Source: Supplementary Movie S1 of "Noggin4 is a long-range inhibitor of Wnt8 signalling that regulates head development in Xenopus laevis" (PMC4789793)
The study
The authors examine what Noggin4 binds, what it does in early frog embryos, and how secreted Noggin proteins move between cells in living tissue.

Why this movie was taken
It compares fluorescence recovery after photobleaching (FRAP) for two proteins in the animal ectoderm of early gastrulae. Embryos were injected with mRNA for EGFP-Noggin4 (left) or EGFP-Noggin2 (right). Green is the EGFP-tagged protein in the narrow intercellular spaces between ectodermal cells, imaged by confocal microscopy. White squares mark the bleached regions: 15×15 on the left, 7.5×7.5 on the right (units not given in this legend; probably µm). Below each image is a plot of normalised intensity in the bleached region against time in seconds, with data points and a fitted curve; a violet vertical line moves along with the images. The two plots have different time axes. The first frame is labelled "before bleaching"; a time in seconds is printed later. No scale bar.

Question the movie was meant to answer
How does fluorescence in the bleached stretch of intercellular space change over time for each protein?

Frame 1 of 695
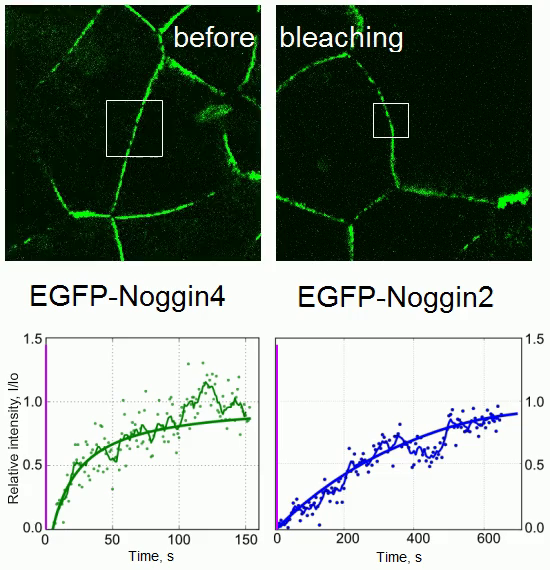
Ectodermal cells at the animal pole of these early gastrulae are translating the injected mRNA, passing EGFP-Noggin4 or EGFP-Noggin2 through the secretory pathway and releasing it into the narrow fluid- and matrix-filled clefts between them. Both proteins are at their pre-bleach distribution: signal traces the large polygonal cells while their interiors stay nearly dark, so most detectable protein is extracellular. The lines are beaded and uneven, and some stretches are thicker, probably because the cleft widens or tilts there, or because protein collects on matrix or cell surfaces.

Within such a cleft, a secreted protein can diffuse freely or pause on binding sites. The classical Noggin is known from other work to bind heparan sulfate through a basic stretch, which is thought to restrict its spread (PMC6154108); whether Noggin2 does the same is likely but is not tested here. Bleaching will destroy EGFP fluorescence in the boxed stretch without removing the protein, so recovery will depend mainly on unbleached molecules entering from the cleft on either side, with new secretion a possible smaller contributor. Each boxed boundary is still fluorescent and continuous with labelled cleft beyond the box, so a supply exists. The Noggin2 box is smaller, which alone should favour faster diffusive refilling; the pre-drawn plots, with different time axes, already summarise the later measurements.

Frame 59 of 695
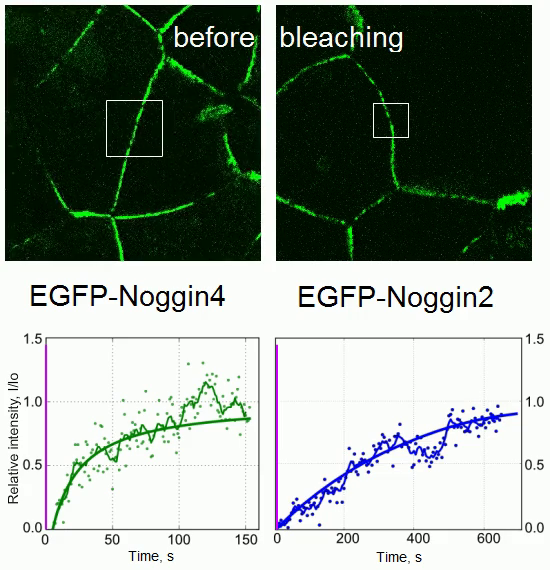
Both ectodermal sheets are still in their pre-bleach state, and neither protein's distribution visibly changes. The same clefts carry EGFP-Noggin4 and EGFP-Noggin2, the cells keep their outlines and contacts, and the boxed stretches remain labelled. Small differences in the beading are no larger than the variation between neighbouring frames, so they don't show protein moving.

This steadiness gives a usable baseline: routine scanning causes no obvious fading, and the boxed boundaries are not drifting out of the focal plane. It does not mean the molecules are still. Individual Noggins may be diffusing along the cleft and binding and releasing partners, but because every copy is fluorescent, balanced exchange leaves the pattern unchanged. Bleaching is needed to make that hidden traffic visible. With no running clock yet, how long this stability lasted in the embryo cannot be judged.

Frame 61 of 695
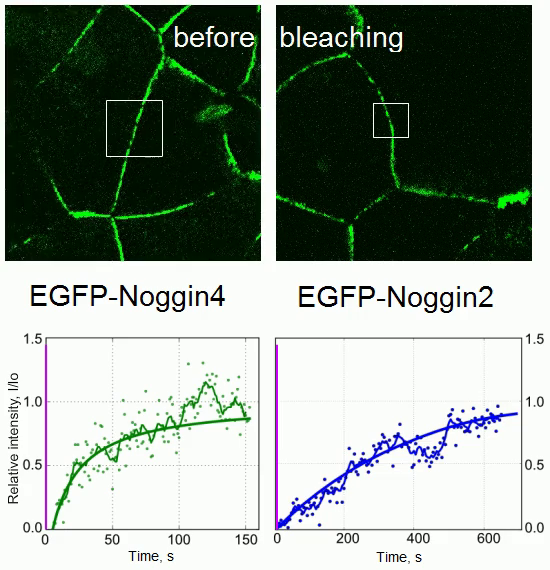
Neither ectodermal sheet visibly changes over these two frames: both are still unbleached, and EGFP-Noggin4 and EGFP-Noggin2 continue to fill the clefts between the same cells, including the boxed stretches. The fine beading along the Noggin2 boundary shifts slightly, but only because its first scan is shown again in place of the second, so it is not evidence of protein moving or being secreted.

In Noggin4, whose images do not repeat, the broader pattern does persist, with the same thick, bright segments beside some cells and the same thin ones elsewhere. That fits stable differences in cleft width or tilt, or in local binding capacity, rather than passing pulses of secretion, though the images cannot separate these possibilities. Exchange of Noggin molecules within each cleft remains hidden until bleaching makes one stretch distinguishable from its neighbours.

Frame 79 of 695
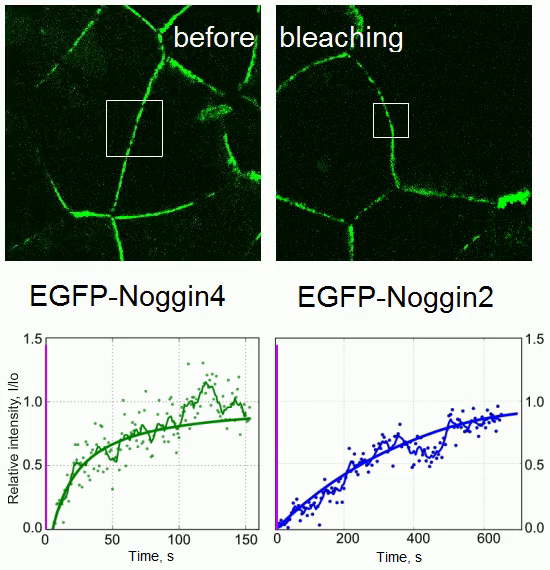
Neither ectodermal sheet visibly changes, and bleaching has not yet begun. EGFP-Noggin4 and EGFP-Noggin2 still label the clefts between the same cells, and both boxed boundaries keep their signal. The speckle in the Noggin4 sheet varies between frames without a trend, so it gives no evidence of secretion, uptake or net flow.

The elongated Noggin4 patch beside one cell also stays the same size and in the same place. It is probably extracellular protein in a cleft cut obliquely, although a local deposit or an intracellular pool cannot be excluded; nothing shows it feeding the neighbouring boundaries.

The two baselines are not equally strong. Noggin4's images keep changing in speckle while its cleft signal holds within a few per cent, so its baseline looks steady. Noggin2's baseline is only two scans shown in turn, so its steadiness here comes from one held image. With no running clock, neither gives stability over a known time.

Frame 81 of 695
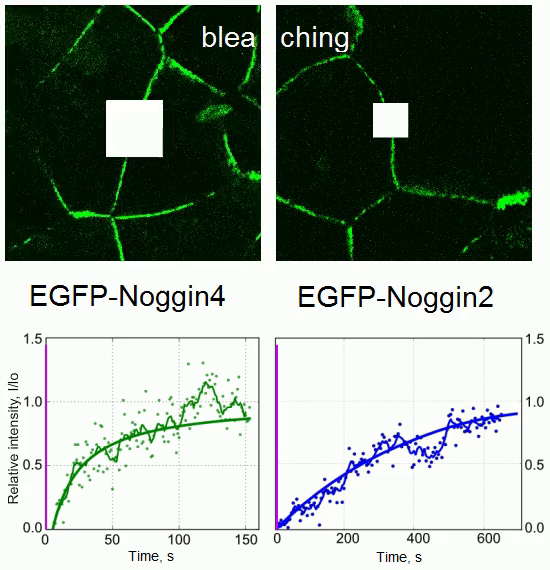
The ectoderm now enters the bleaching step, when intense light should destroy the EGFP chromophores in one stretch of cleft in each embryo while leaving the Noggin proteins in place, still able to diffuse or hold their binding sites. From here each cleft should contain two populations of the same protein, dark inside the box and fluorescent outside, so exchange between them can be measured. The filled squares are drawn over the images and hide the targeted boundary, so the loss of signal itself cannot yet be seen.

EGFP-Noggin4 and EGFP-Noggin2 still label the cleft up to both edges of each box, and neighbouring cells keep their outlines, with no sign of retraction or damage. A reservoir therefore remains on both sides. Molecules mobile enough to cross the box during bleaching could be bleached too and dim the flanks, but no such dimming is evident, although these images may not have been taken during the exposure.

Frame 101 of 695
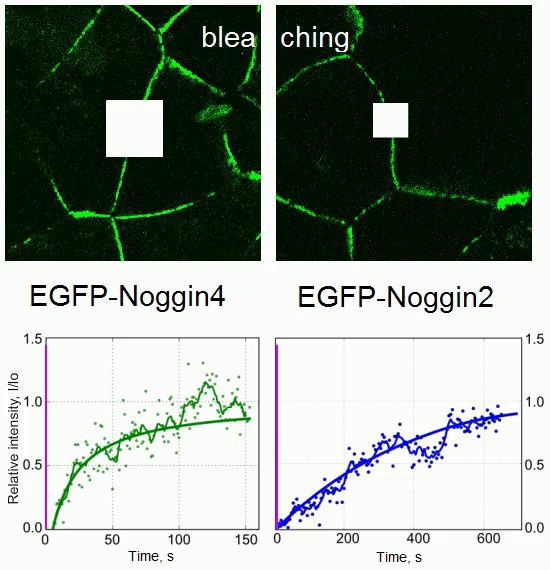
Neither ectodermal sheet visibly changes while the bleaching step is shown. EGFP-Noggin4 and EGFP-Noggin2 keep the same distribution in the clefts outside the boxes, right up to their edges, and the cells bordering the targeted boundaries keep their contacts. The speckle in the Noggin4 sheet only flickers, with no trend toward loss or spread.

Inside the boxes, EGFP is presumably being destroyed, but the filled squares hide it and the time markers stay at zero. The unchanged flanks say little about mobility. The Noggin2 image behind its square is one of the two earlier pre-bleach scans, replayed; the Noggin4 speckle keeps changing, but its flanks are undimmed, so its images probably also predate the exposure. They cannot show whether bleached molecules are already leaking out or fluorescent ones entering. That matters most for a fast-moving protein, because exchange during the exposure would blur the bleached edge and make later recovery harder to interpret. The first uncovered images will show how deep and how sharply bounded each bleached gap is.

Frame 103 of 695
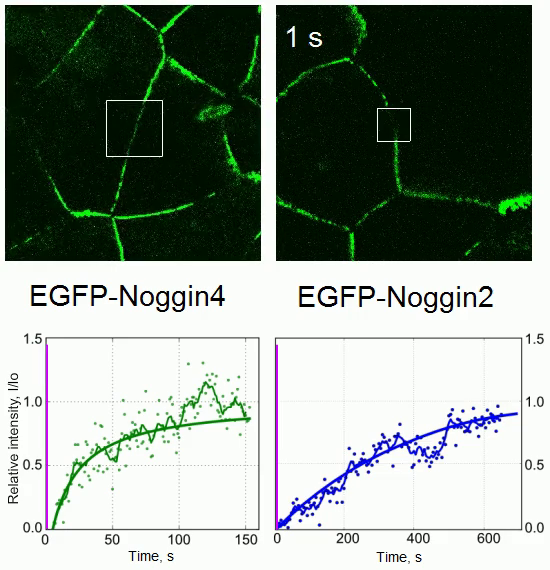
Bleaching has split each targeted cleft into a dark stretch of Noggin flanked by fluorescent supply. At 1 s, EGFP-Noggin2 in its box is down to roughly a sixth to a fifth of its earlier signal, most of it next to one edge, where the box still catches some bright cleft; at the other edge the dark gap runs slightly beyond the box. EGFP-Noggin4 remains as a thin, broken trace at about a quarter to a third of its earlier signal. Clefts elsewhere keep about 97% of theirs and the cells keep their outlines, so the loss is local photodestruction rather than a boundary opening or leaving focus.

The Noggin4 cleft just beyond one edge of its box is also about a fifth dimmer. This and the remnant could come from mobile molecules crossing the box during exposure, or from a shallower bleach with spread of the bleaching light. One image cannot separate these, so it is not yet evidence of faster movement. Because the remnant is visible while the plotted recovery starts near zero, the curve has probably had this residual signal subtracted.

The Noggin2 sheet and its box have shifted slightly together, probably through tissue drift between the replayed pre-bleach scan and this one.

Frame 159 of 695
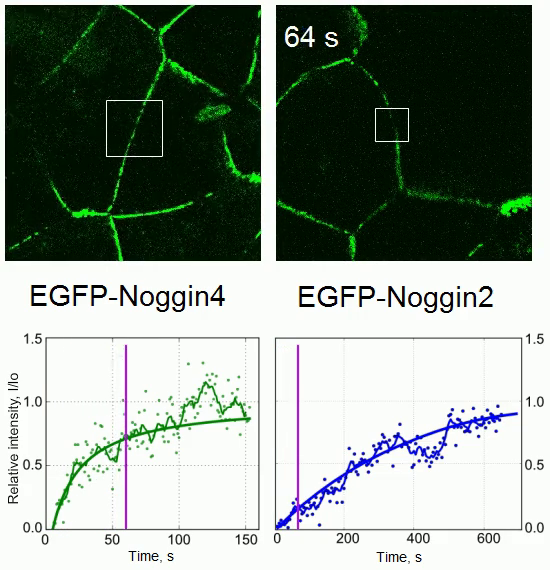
EGFP-Noggin4 is re-entering its bleached cleft faster than EGFP-Noggin2, although its box is drawn about 1.6 times as wide. By about 60 s the thin, broken Noggin4 trace has become a more continuous line joining the labelled cleft at both ends, and the boxed signal has risen from about a quarter or third to half of its pre-bleach level. Its fit passes half by about 30 s and reaches about 0.7, a larger recovery than the images show, perhaps because of how the curve was normalised. Noggin2 gains little: faint, patchy signal, about a quarter of its pre-bleach level or less at 64 s, with a fit near 0.15, despite fluorescent protein right beside the box.

Noggin4 therefore probably moves along the cleft with less retention, while Noggin2 is probably held by repeated binding, plausibly to heparan sulfate proteoglycans, which these images do not identify. From about 12 s the Noggin4 cleft bordering one edge of the box becomes 10 to 15% dimmer and stays so, while separate clefts do not fade. That suits export of fluorescent copies into the gap better than fresh secretion, although the step is abrupt and a small tissue shift could contribute. Slow refilling so far does not mean Noggin2 is permanently immobile. The Noggin2 box follows slight tissue drift, so its gap remains sampled.

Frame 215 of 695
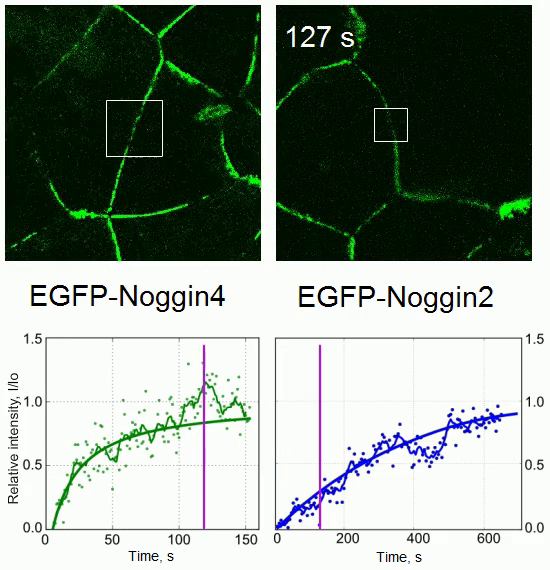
EGFP-Noggin4 is approaching balanced exchange with the neighbouring cleft, while EGFP-Noggin2 has hardly begun to refill its own. Between about 60 and 118 s, the Noggin4 fit rises only from about 0.7 to 0.83, and the boxed signal from about half to somewhat under 0.6 of its pre-bleach level: as bleached and fluorescent copies mix, the gradient driving net entry shrinks. Noggin2's boxed signal stays near a fifth to a quarter of its pre-bleach level from 64 to 127 s. Its fit rises to about 0.28, and the smoothed measurements mostly lie below it. The cleft beside its box also dims slightly over the same interval, through fading, focus or loss of protein into the gap, which may hide a small real gain.

Such slow net entry fits molecules repeatedly captured and released by cleft binding sites, but so far it does not show how much Noggin2 is mobile. The images do not resolve an advancing front from either end.

The smoothed Noggin4 values briefly exceed 1, which refilling by exchange alone should not produce. The boundary shows no matching surge, so noise or slight focus drift in this thin cleft is more likely than a burst of secretion.

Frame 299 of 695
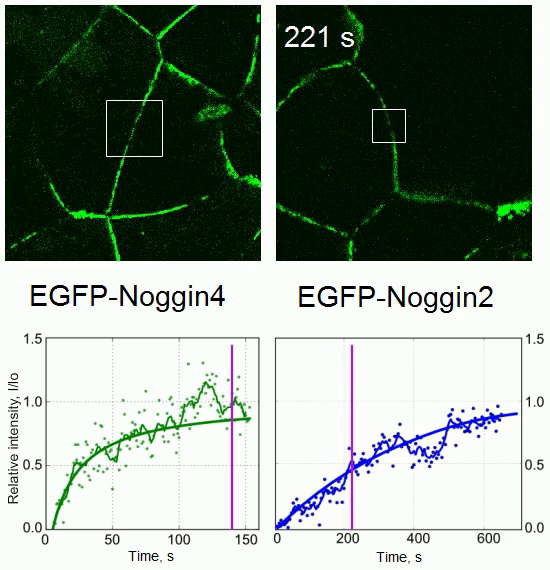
EGFP-Noggin2 is now visibly refilling its bleached cleft, which shows that some of it is mobile. Between 127 and 221 s its fit climbs from about 0.28 to 0.46, and the boxed signal from about a quarter to over a third of its pre-bleach level, although the boundary stays faint and patchy across the box. Most of the visible gain comes after about 200 s, when the smoothed measurements also rise to meet the fit. The cleft outside the box brightens at the same time, so a small focus change probably adds to real entry; nothing indicates sudden release or secretion.

Noggin2's fit needs roughly 240 s to reach half its pre-bleach level, against about 30 s for Noggin4 in a wider box, an eightfold difference in time. If diffusion slowed by rapid binding sets both rates, time scales with length squared and the difference in mobility would be larger still. If slow unbinding sets Noggin2's rate, that scaling fails.

The Noggin4 boundary kinks where it enters its box just before its marker stops near 140 s, at a fit of about 0.85, so cells there are moving slightly. Its panel then replays late scans and says nothing about Noggin4 at 221 s.

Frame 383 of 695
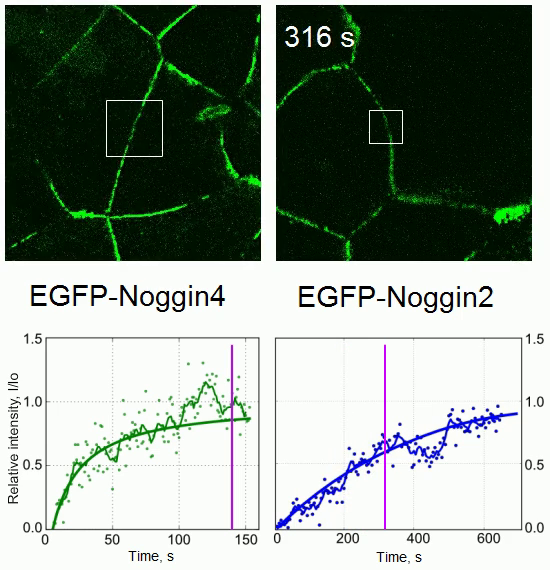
EGFP-Noggin2 is still being exchanged into its bleached cleft, so more of it proves mobile, but the fitted net gain is beginning to slow. The fit rises from about 0.46 at 221 s to 0.60 at 316 s, slightly less than over the preceding, similar interval, and the boxed signal in the images rises from over a third to about half of its pre-bleach level. The trace across the box is more continuous but still thin and faint, with no front advancing from either end. The cells keep their contacts while the sheet and box drift slightly.

The shape of the recovery is informative. Simple diffusion across sharp bleach edges should start steeply and then flatten, so fourfold more time would only about double the early recovery. Noggin2 instead goes from about 0.15 at 64 s to 0.5 near 250 s. That hints at slow release from binding sites as a limiting step, although a bleach spread beyond the box, or small focus changes, could give a similar curve. Comparing mobilities from box size and time alone is therefore unsafe. Noggin4's marker remains stopped, adding no new evidence.

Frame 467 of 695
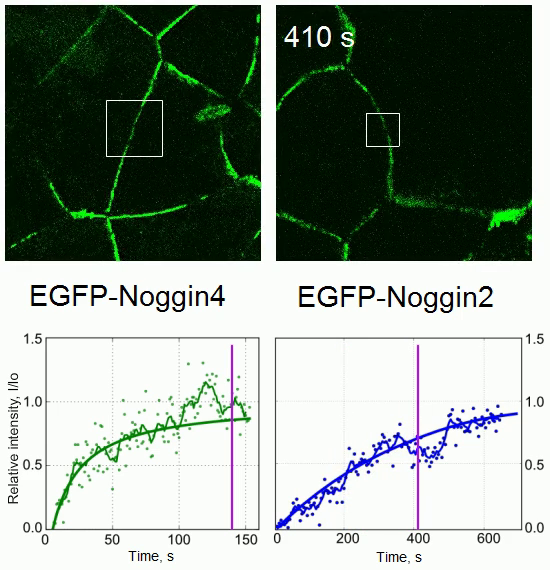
EGFP-Noggin2 shows no clear further gain in its bleached cleft over this interval, although the fit rises from 0.60 to about 0.71. The smoothed measurements reach roughly 0.7 near 355 s, then fall to about 0.6 by 410 s, while the boundary in the box stays thin and patchy.

Passive exchange with a brighter cleft should not produce a sustained net loss. Uptake by the bordering cells could remove protein, but no new fluorescent vesicles appear inside them. The sheet keeps drifting and the box is moved to follow it, so a small change in focus or tracking along such a narrow cleft is the likelier cause. The cells keep their contacts and the large Noggin2 deposit nearby persists, so the tissue itself looks intact.

Deviations of this size also weaken my earlier argument for slow unbinding, which relied heavily on the shape of the fitted curve. Slow overall recovery remains secure; its limiting step does not. Noggin4's marker is still stopped.

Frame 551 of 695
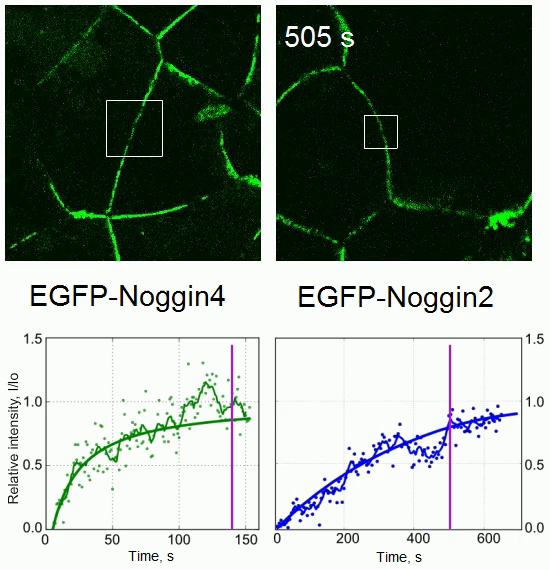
EGFP-Noggin2 in the bleached cleft has gained little over this interval: a thin, nearly continuous trace crosses the box, but its signal rises only from about 0.5 of the pre-bleach level at 410 s to just over 0.5 at 505 s. Measured against the cleft on the better-labelled side, itself dimmer than before bleaching, refilling is closer to four fifths, which agrees with the fit of about 0.80. Much of the Noggin2 is therefore exchangeable, but the fraction depends on which reference is used.

The plotted path is more uneven than the images. The smoothed measurements stay near 0.55 to 0.6 until about 480 s, then climb to about 0.85 just after 500 s, faster than the initial recovery even though the gradient driving entry is now smaller. Passive exchange should not accelerate like this, and the boundary shows no comparable jump, so changed focus or placement of the measured region on this narrow, drifting cleft is likelier than a burst of secretion. The cleft on the other side of the box, and the large deposit's outline, look different from before, as expected if the sheet is moving through the focal plane. Noggin4's marker is still stopped.

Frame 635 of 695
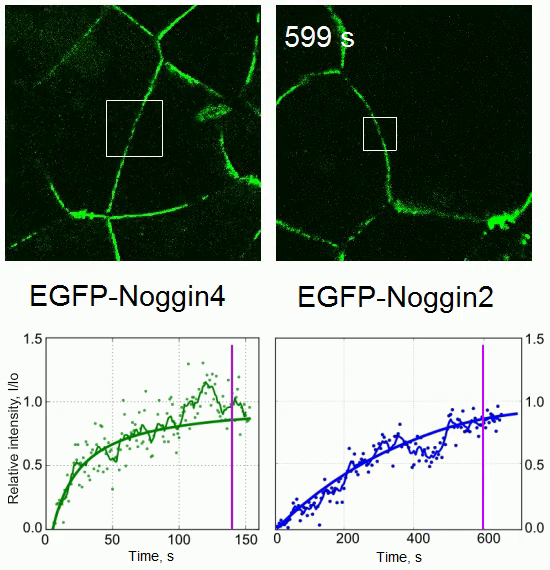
EGFP-Noggin2 continues to brighten slowly in the bleached cleft. From 505 to 599 s the boxed signal rises from just over half to about two thirds of its pre-bleach level and the thin trace remains nearly continuous, while the smoothed measurements stay near 0.8 to 0.85 and the fit rises from about 0.80 to 0.86. The cleft beside the box brightens at the same time, so much of this rise could be the sheet moving into better focus, and the net gain relative to that neighbour is small. Exchange is probably close to balance. The cells keep their contacts as the sheet drifts slightly.

The remaining deficit could be Noggin2 held on long-lived binding sites, unfinished exchange, or fading from repeated scanning; these data cannot separate them.

Noggin2's fit took about 590 s to reach the 0.85 that Noggin4's reached by 140 s. That gap is roughly fourfold, against about eightfold at half recovery, so a single ratio does not describe their mobility difference. Noggin4's longer tail would suit diffusion along a cleft, but its late measurements are too noisy to prove it. Its marker is still stopped.

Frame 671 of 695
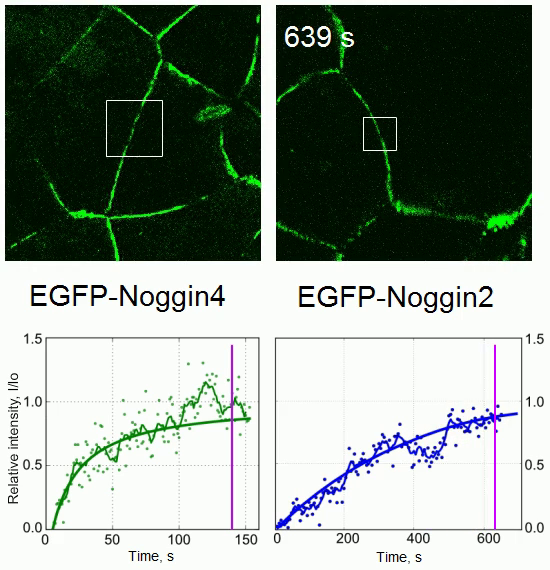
EGFP-Noggin2 in the bleached cleft brightens a little further: from 599 to 639 s the boxed signal rises from about two thirds to about three quarters of its pre-bleach level, the smoothed measurements stay around 0.85 to 0.9, and the fit rises by only about 0.02. The whole sheet is slightly brighter too, so focus may account for part of it. Most of this Noggin2 is exchangeable, with between an eighth and a quarter still unaccounted for, depending on the reference. The fit continues upward past the last measurements, so a true plateau, and hence a permanently bound fraction, is not established.

The cells keep their contacts, and the nearby Noggin2 deposit changes outline only slightly, consistent with continuing drift. Noggin4's marker remains stopped.

The secure difference is one of rate: Noggin4's gain comes mainly within the first minute, Noggin2's over minutes. In the embryo, this would probably let Noggin4 spread farther from its source while Noggin2 lingers nearer, although one cleft per protein cannot establish range or identify the binding partner.

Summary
Animal-pole ectodermal cells secrete EGFP-Noggin4 or EGFP-Noggin2 into the narrow clefts between them, where each protein can diffuse and pause on binding sites. Before bleaching, both outlined the cells and left their interiors nearly dark. Bleaching left a local gap in fluorescence, still flanked by labelled protein: at 1 s a broken Noggin4 trace kept a quarter to a third of its signal, while the Noggin2 gap was darker. By about 60 s, Noggin4 rejoined the cleft across its box at about half its pre-bleach signal, with its fit near 0.7; its fit reached 0.85 by 140 s, where its marker stopped, but the images show somewhat under 0.6. Noggin2 hardly changed in the first two minutes, reached about half its pre-bleach signal near 300 s, paused until about 500 s, and was near three quarters at 639 s, with its fit at about 0.87. The cells kept their contacts throughout. Exchange of mobile molecules along the cleft best explains both recoveries, with Noggin2 probably slowed by repeated binding. Fresh secretion may contribute but was not seen.

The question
Both proteins recover much of their fluorescence, but Noggin4 gains most of its recovery within about a minute and Noggin2 takes several minutes, although Noggin4's box is wider. For the two clefts shown, the movie answers this clearly as a difference in rate. The gap is visible in frame 103, the contrast is strongest between frames 159 and 215, and Noggin2's slow refilling runs through frames 215–671. The extent and mechanism are answered only partly. The images show a smaller Noggin4 recovery than the curve, and not the abrupt Noggin2 rise plotted near 490–500 s, so the values depend on normalisation and on where the thin cleft was sampled. Noggin4's panel replays late scans after about 140 s, and Noggin2 drifts. The companion movie shows this Noggin4 recording and curve with a smaller box, so the length behind the curve is uncertain. A single cleft per protein cannot give reliable diffusion constants, a permanently bound fraction or the binding partner.

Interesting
Noggin4's beads and thin spots beside the box largely keep their places for about two minutes after bleaching, although protein in the bleached stretch is being exchanged; the fine pattern then changes around 130–145 s, when the boundary kinks. Cleft geometry or fixed binding capacity may set the pattern. I am moderately sure it outlasts the exchange, but unsure why. Bleaching thick and thin segments, with an inert extracellular dye filling the clefts, would distinguish these.

The Noggin4 cleft at one edge of the box dims by 10 to 15% from about 12 s while separate clefts do not. This would fit a neighbour supplying the gap, but the step is abrupt and tissue movement could cause it. Several clefts, with a membrane marker to correct for focus, would tell.

Noggin2's early recovery is slow rather than steep, unlike simple diffusion across sharp edges. Slow unbinding, a broadened bleach or focus changes could explain this; my confidence is low. Varying bleach length would help: a binding-limited rate should barely change. Heparinase treatment would test proteoglycan binding.

A large Noggin2 deposit persists while its outline changes. It could be matrix-trapped protein, a wide cleft or an oblique cut. Z-stacks and bleaching the deposit itself would tell.

